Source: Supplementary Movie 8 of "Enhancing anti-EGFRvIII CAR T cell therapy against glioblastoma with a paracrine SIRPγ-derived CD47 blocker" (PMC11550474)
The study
The authors engineer human T cells with a chimeric antigen receptor (CAR) against EGFRvIII, a tumour-specific EGFR variant. Some versions also secrete SGRP, a SIRPγ-derived protein that binds CD47. They test these cells on glioblastoma lines in culture and in mice.

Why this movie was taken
It is one of eight co-culture time-lapses pairing a target line with a CAR T cell type. Here the tumour cells are human U251, sorted as EGFRvIII-negative, with anti-EGFRvIII CAR T cells that secrete SGRP. Green is nuclear-restricted EGFP in the tumour cells, used as a viability reporter; red is mCherry in the CAR T cells; grey is brightfield. Tumour cells were plated as a monolayer 24 h before T cells were added. Incucyte S3, 10X objective, one image every 4 h for 72 h; each time point is repeated over many file frames. Single panel, with no clock or scale bar visible in the frames supplied. The T cell to tumour cell ratio for this movie is not stated.

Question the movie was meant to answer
What happens to the number and appearance of the U251 cells and of the T cells over the co-culture?

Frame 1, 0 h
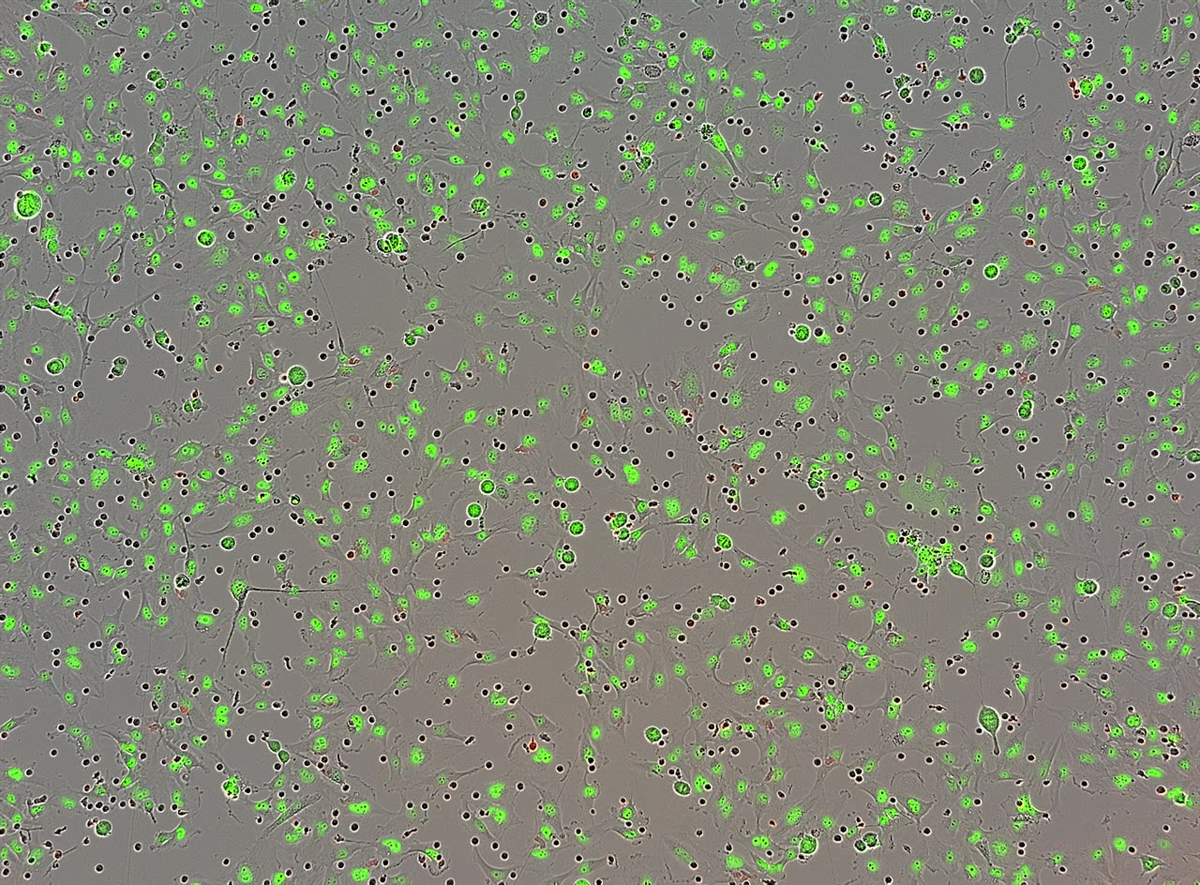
This co-culture tests whether the CAR T cells need their antigen to kill. Normally, a CAR that binds EGFRvIII clusters at the contact and signals through its intracellular domains; the T cell then releases perforin and granzymes, secretes cytokines, enlarges and divides. These U251 cells were sorted as EGFRvIII-negative, so the CAR should have little to bind, although residual positive cells or recognition through the T cells' own receptors could still cause some killing. The secreted SGRP should mask CD47, the "don't eat me" signal read by SIRPα on macrophages and microglia. No phagocytes were added, so that arm has no obvious effector here.

At the start, the tumour cells look mostly healthy: they are flat and spread with thin processes, and their nuclei retain EGFP around dark nucleoli. They form an incomplete monolayer with open gaps, leaving room to grow. Scattered large, rounded, EGFP-positive cells are probably in mitosis or weakly attached, though some may be dying, and one granular clump probably contains damaged cells. The T cells are small, round and mostly single or in small groups, without the large clusters typical of activated cultures. Only some show clear mCherry, so the rest may express it weakly or lack the construct.

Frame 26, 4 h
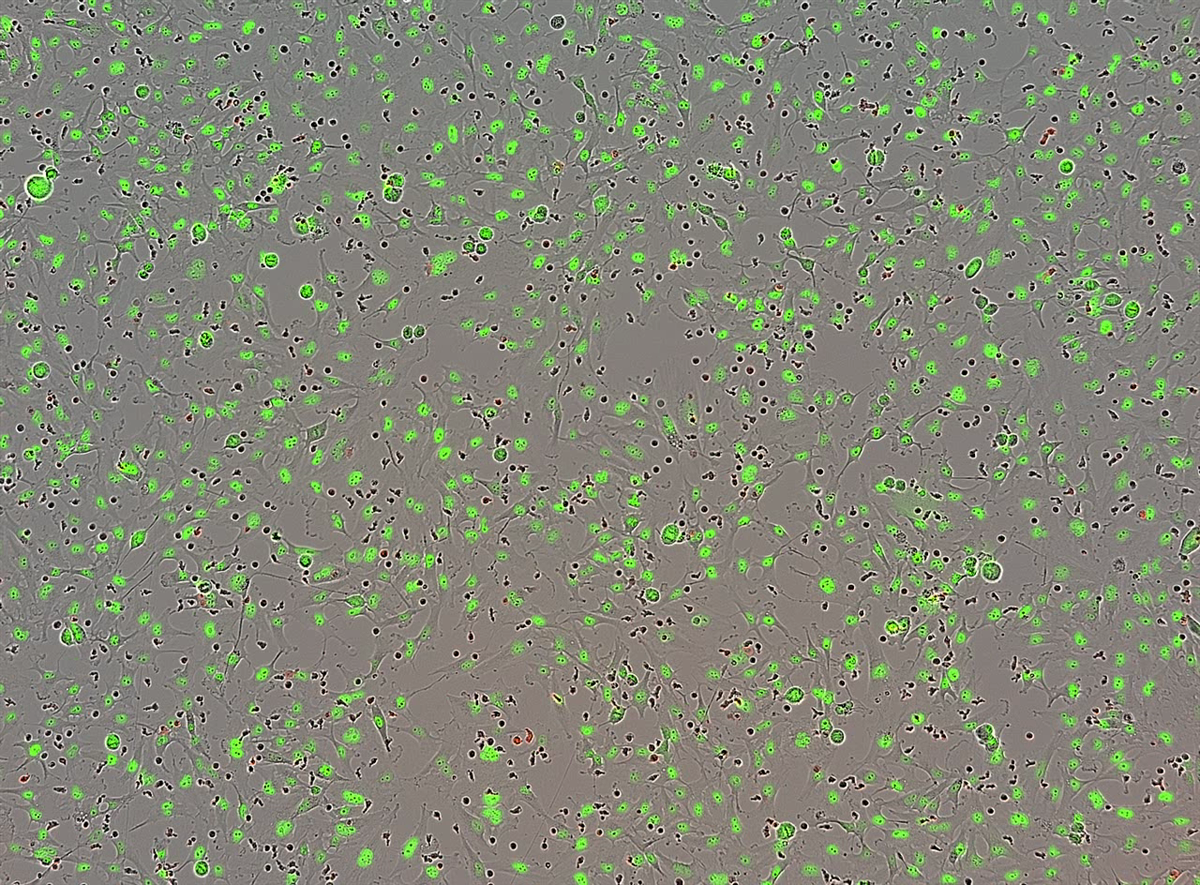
The T cells have gone from resting on the culture to crawling through it, but killing has not begun on any visible scale. Many that were smooth and round are now elongated or irregular, with small protrusions, the amoeboid shape of motile T cells. This probably reflects settling, warming and integrin adhesion (such as LFA-1 to ICAM-1) to tumour cells or the dish. It lets them scan surfaces and needs no CAR signal, so it is not evidence of antigen recognition. They remain small and mostly dispersed, without the enlarged cells and big clusters of strong activation.

The U251 cells stay spread and are already dividing, with slightly more EGFP-filled nuclei than at 0 h. Some rounded cells carry a straight chromosome plate across their middle, with EGFP released through the whole cell as expected once the nuclear envelope opens, so they are in mitosis; paired rounded cells fit daughters that have just separated. One giant round cell seems to persist from 0 h, too long for a normal mitosis, so it may be polyploid, arrested or poorly attached. Four hours is early, and slower killing remains possible.

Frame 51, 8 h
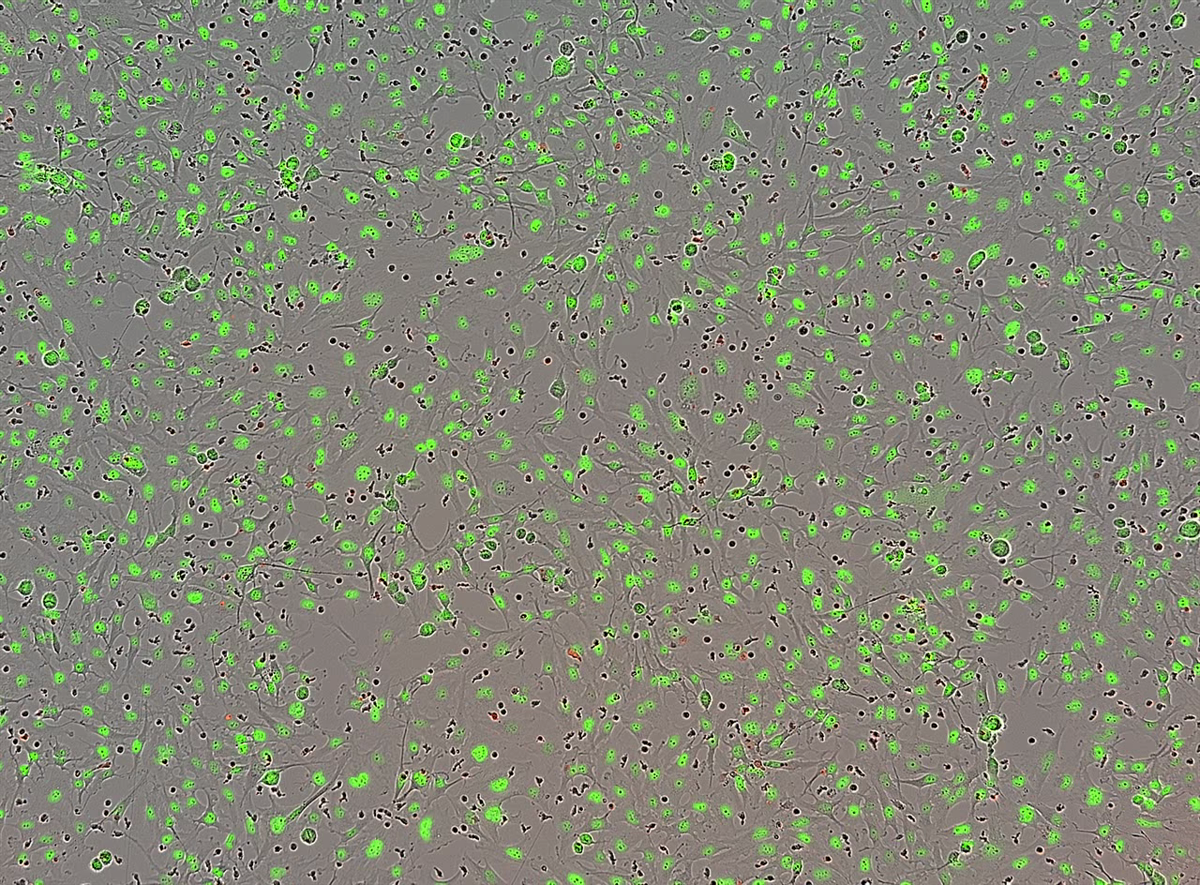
The tumour cells are still growing and spreading 8 h in, with no sign of collective killing. U251 nuclei keep their EGFP and dark nucleoli and look at least as numerous as at 4 h, while flat cell bodies and long processes have filled parts of several gaps. Most round EGFP-positive cells from 4 h are no longer in place, and new singles and pairs have appeared elsewhere. This turnover fits cells rounding for mitosis, dividing and respreading better than a growing pool of dying cells, although 4 h sampling misses the divisions themselves.

The giant round cell is gone; near its site is an irregular, granular EGFP-positive mass with small dark cells or fragments around it. It may have died or partly attached, and one case cannot be credited to CAR killing.

The T cells remain small, mostly dispersed and often elongated, so they probably continue to scan without strong activation. mCherry stays sparse, giving no evidence of expansion.

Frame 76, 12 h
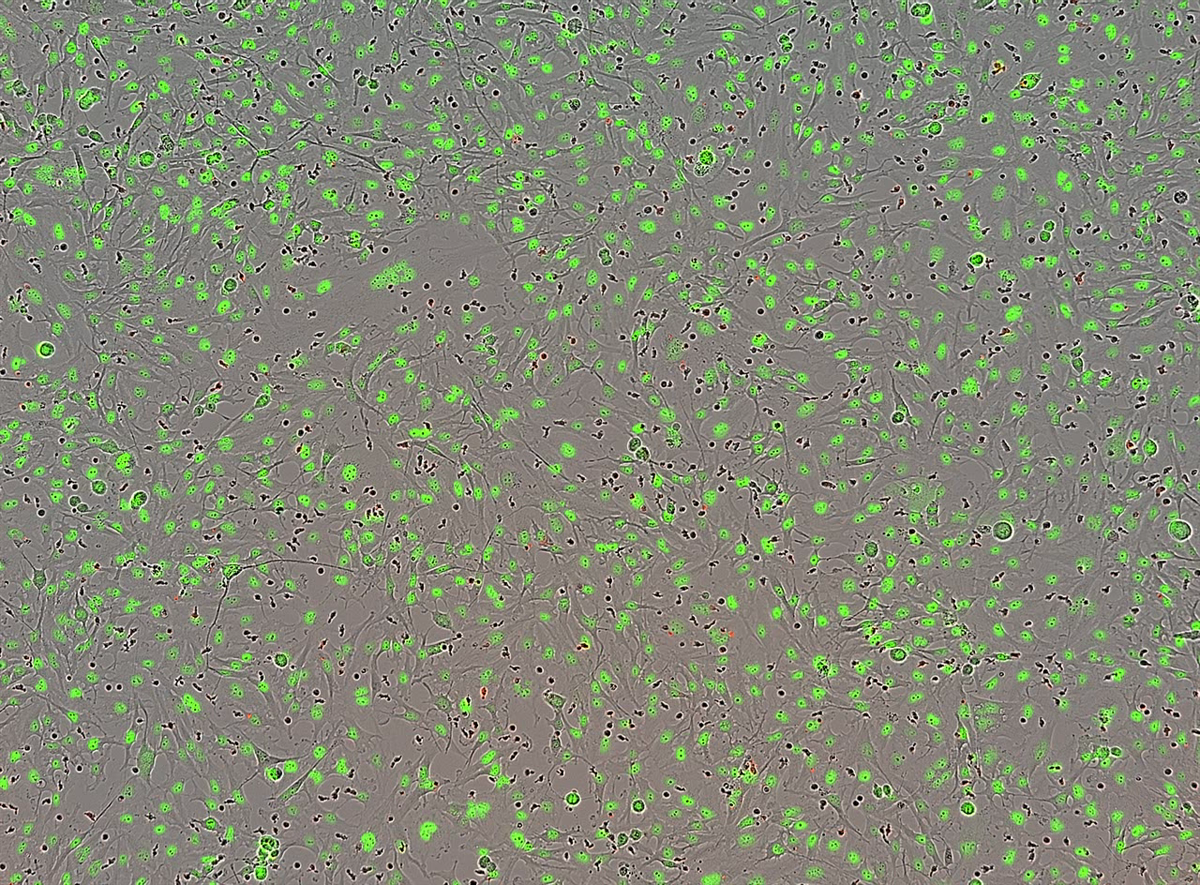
The U251 cells are still winning space from the gaps rather than being cleared. Thin processes and flat cell bodies now cross several areas that were open at 8 h, and EGFP-positive nuclei with dark nucleoli have become more numerous. Most rounded singles and pairs, including a knot in the crowded upper-left region, have gone without leaving a hole, so most probably divided or reattached and spread, although a few could have died and drifted off. Two very large round cells to the right have stayed round, which fits arrest or poor attachment better than normal mitosis.

Where the giant round cell gave way to a granular mass at 8 h, a broad flat cell with speckled, many-lobed EGFP now lies, so the giant more probably attached and spread than died. A second such cell occupies one apparent gap: a large, lobed nucleus with many nucleoli, probably a polyploid giant whose very thin cytoplasm covers much of that space.

The T cells remain small, in singles or loose groups, with sparse mCherry. They show no visible enlargement, large clusters or expansion, consistent with weak or absent CAR stimulation.

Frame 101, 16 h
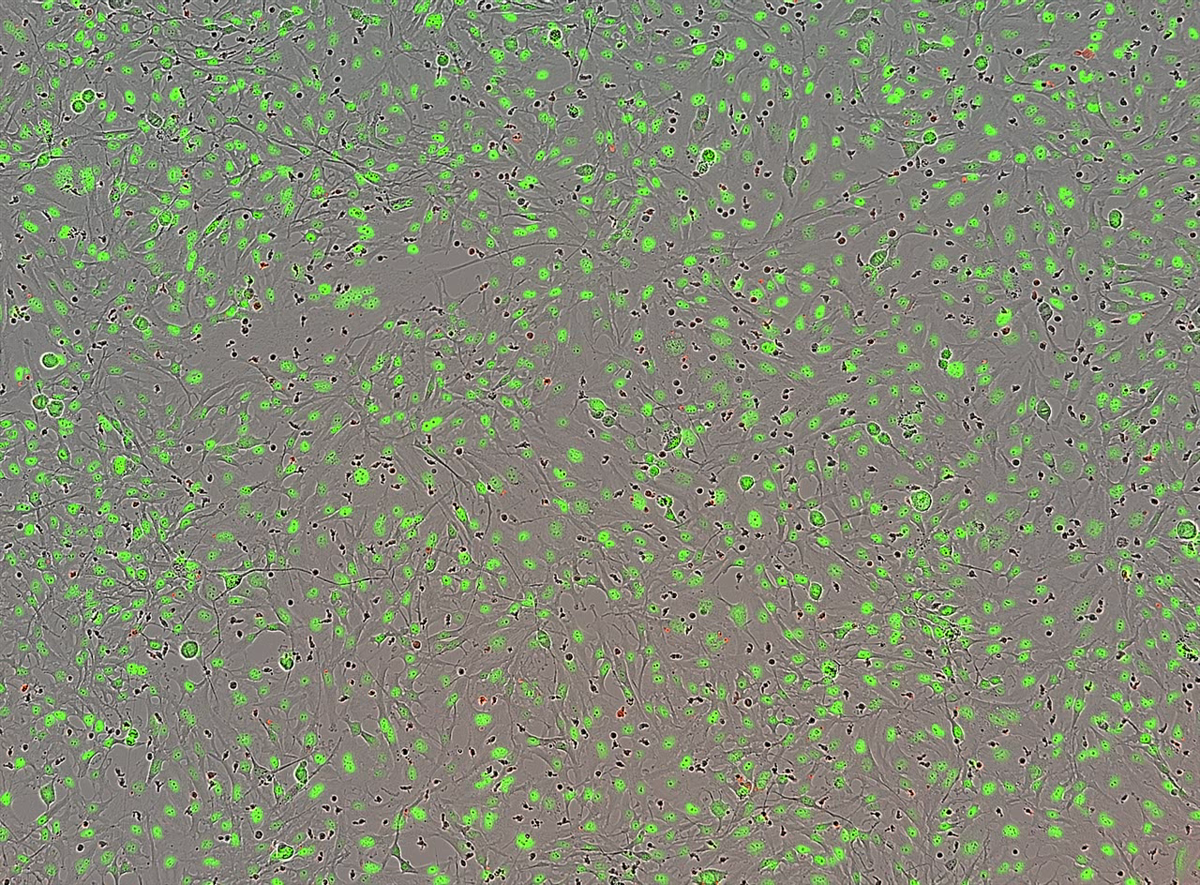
The U251 population is still growing through T cell contact, and nothing suggests delayed killing has started by 16 h. EGFP-filled nuclei keep increasing, and flat bodies and processes have thickened the network, particularly on the left. Division is directly visible: some rounded or spindle-shaped cells hold band-like chromosome plates with EGFP spread through the cell. A few cells stayed round for the full interval, including one at the left margin and one at the right. The other large round cell on the right is no longer in place; a large EGFP-filled round cell now sits in the crowded area beside its old site, so it may have shifted, unless it spread, divided or detached.

The giant cell in the gap keeps its EGFP and has shifted its lobed nucleus, or cluster of nuclei, leftward, so it is probably alive and motile. The similar giant cell at upper left supports polyploidy or multinucleation as a feature of this line rather than T cell damage.

The T cells stay small and loosely scattered and have begun to thin out, with roughly a quarter fewer in view than at 4 h; some may have died, detached or become hidden. They show no expansion or activation clusters.

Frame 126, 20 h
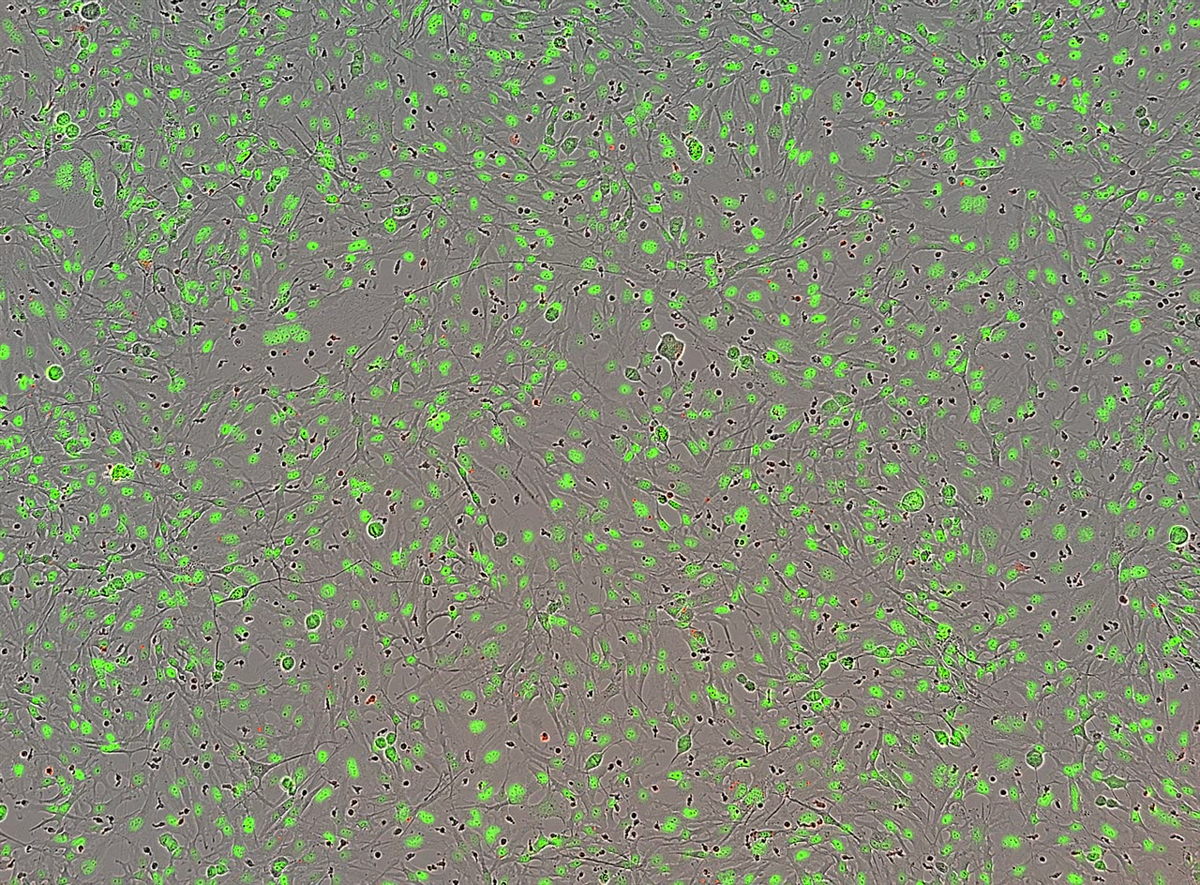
The U251 cells keep growing despite 20 h of T cell contact, as expected if the CAR has no antigen to engage. EGFP-positive nuclei are at least as dense as at 16 h, and processes have narrowed the gaps further. Fresh rounded pairs suggest continued division, while the large round cells at the right persist.

Both giant cells retain EGFP. The one in the gap has gathered its nuclei, or nuclear lobes, into a compact cluster, probably by internal repositioning as it moves.

A few cells look stressed. In the crowded left region, a cell with a bright lobed nucleus has become a knobbly, blebbed mass, probably dying. Near the centre, a large pale-nucleus cell seems to have contracted into an irregular, refractile body, which could be death or mitotic entry. Such isolated cases could be spontaneous and do not show T cell killing.

The T cells remain small and dispersed, and look somewhat fewer, through death, movement or concealment among tumour cells; they are not visibly expanding.

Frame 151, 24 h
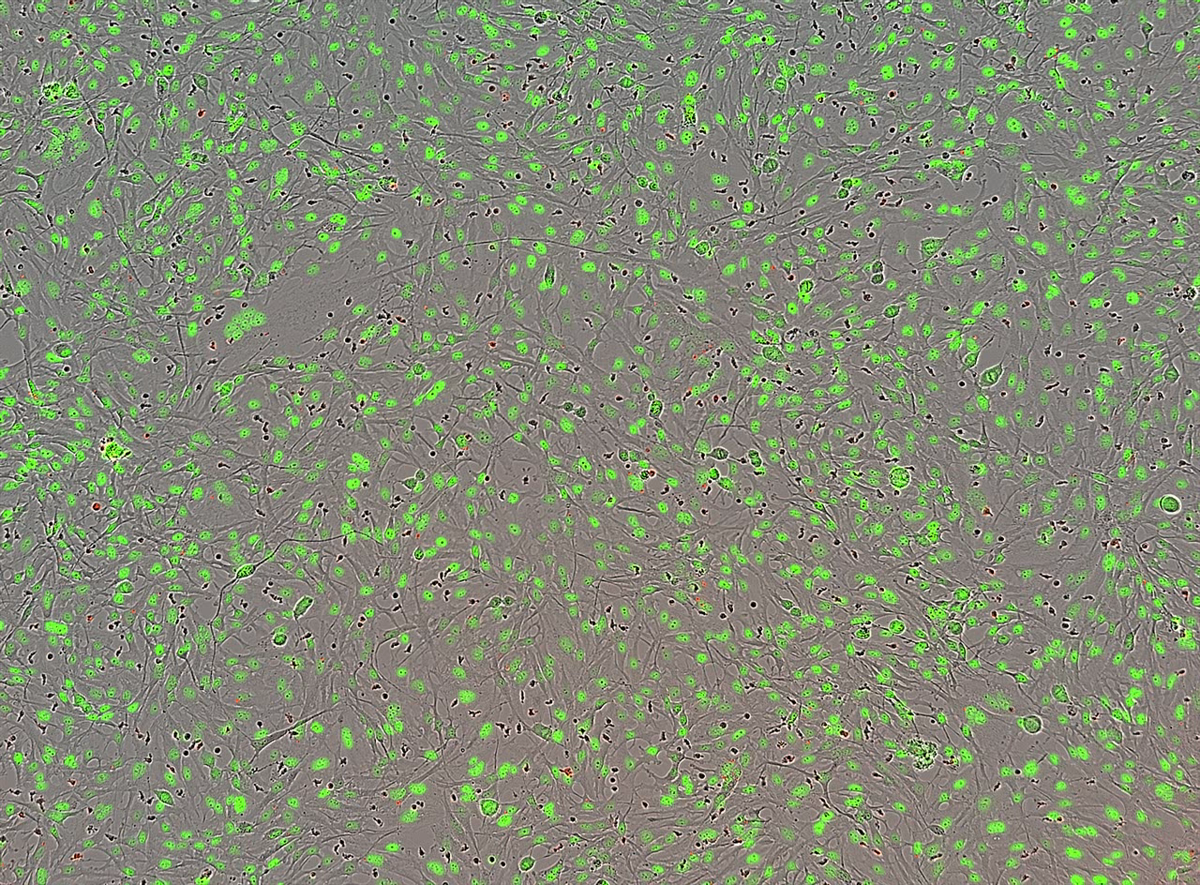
At 24 h the U251 population is still adding cells, though more slowly, so a full day beside these T cells has not started widespread killing. EGFP-positive nuclei are now nearly twice as numerous as at the start, and processes fill most remaining gaps. Some rounded cells from 20 h, including one near the left margin, are no longer rounded and have left no hole, most consistent with respreading or division. The refractile cell near the centre has also gone; division, spreading or detachment would all fit.

The giant cell in the gap keeps its clustered nuclei well to one side of a broad, granular sheet of cytoplasm, so it looks alive.

A few cells look damaged. The knobby mass on the left persists with small dark cells against it, probably T cells, and still holds EGFP, so EGFP loss may lag behind death. A new granular, fragmented-looking EGFP-positive mass at lower right is probably another dying cell. Neither establishes CAR killing. T cells remain small and scattered, roughly 40% fewer in view than at 4 h, the opposite of expansion.

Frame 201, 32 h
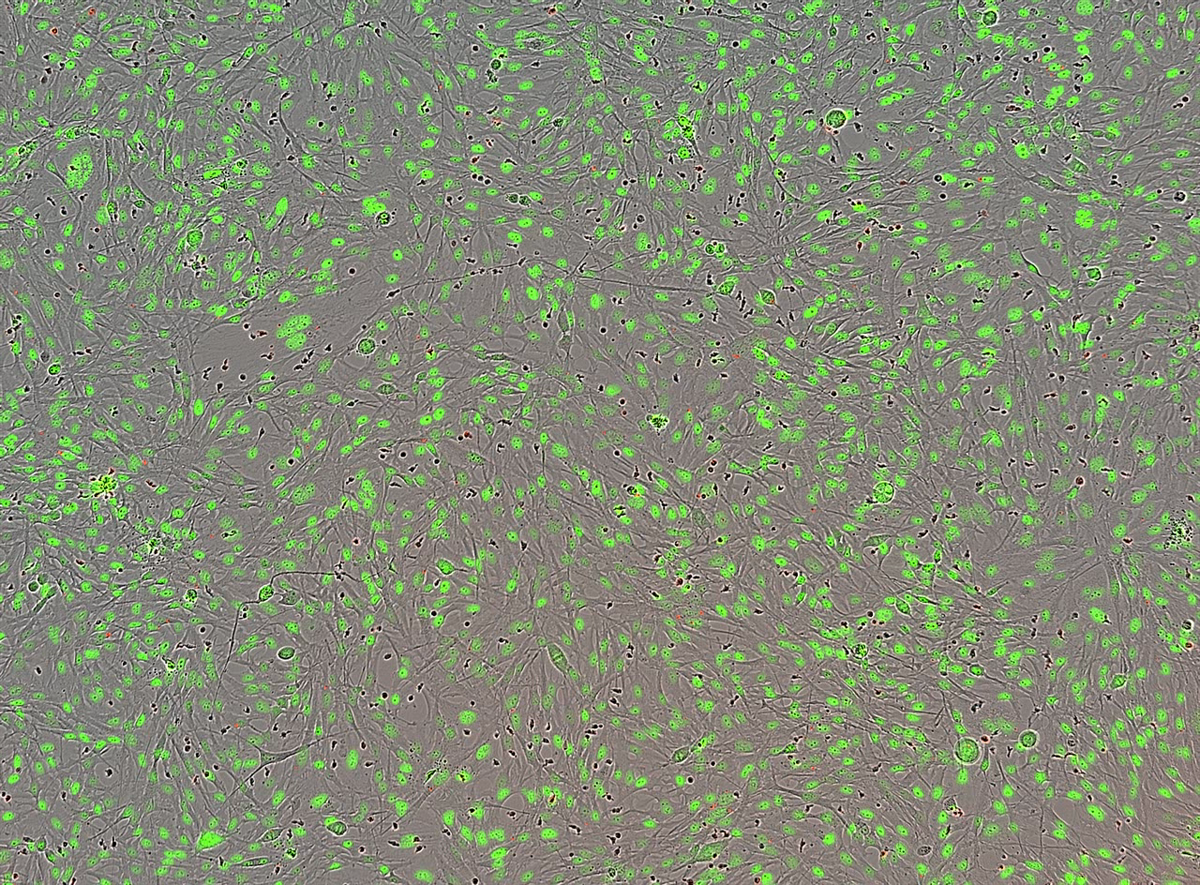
The U251 cells are now close to confluent, with about twice as many EGFP-positive nuclei as at 0 h. Between 24 and 32 h they keep packing in, more slowly than before, and align in parallel streams, as crowded spindle-shaped glioma cells often do. New rounded cells among them fit continued division.

The giant cell in the gap moves its nuclear cluster back across its thin sheet, so cytoplasm that lay ahead of the nuclei now trails behind. This reversal, and EGFP kept in its lobes, support a living motile cell.

Isolated deaths continue. The large cell at the right margin that had stayed round has broken into a granular mass by 28 h, perhaps death after mitotic arrest. A bright, blebbed cell has appeared near the centre, and pale fragments at upper left. The knobby mass persists with T cells around it. These are too few to offset growth, and low-level T cell killing cannot be excluded.

The T cells remain small and scattered and are clearly dwindling, to about half the number visible at 4 h, through death, detachment or concealment under the thickening layer. With mCherry sparse and no activation clusters, they appear to lack sustained stimulation.

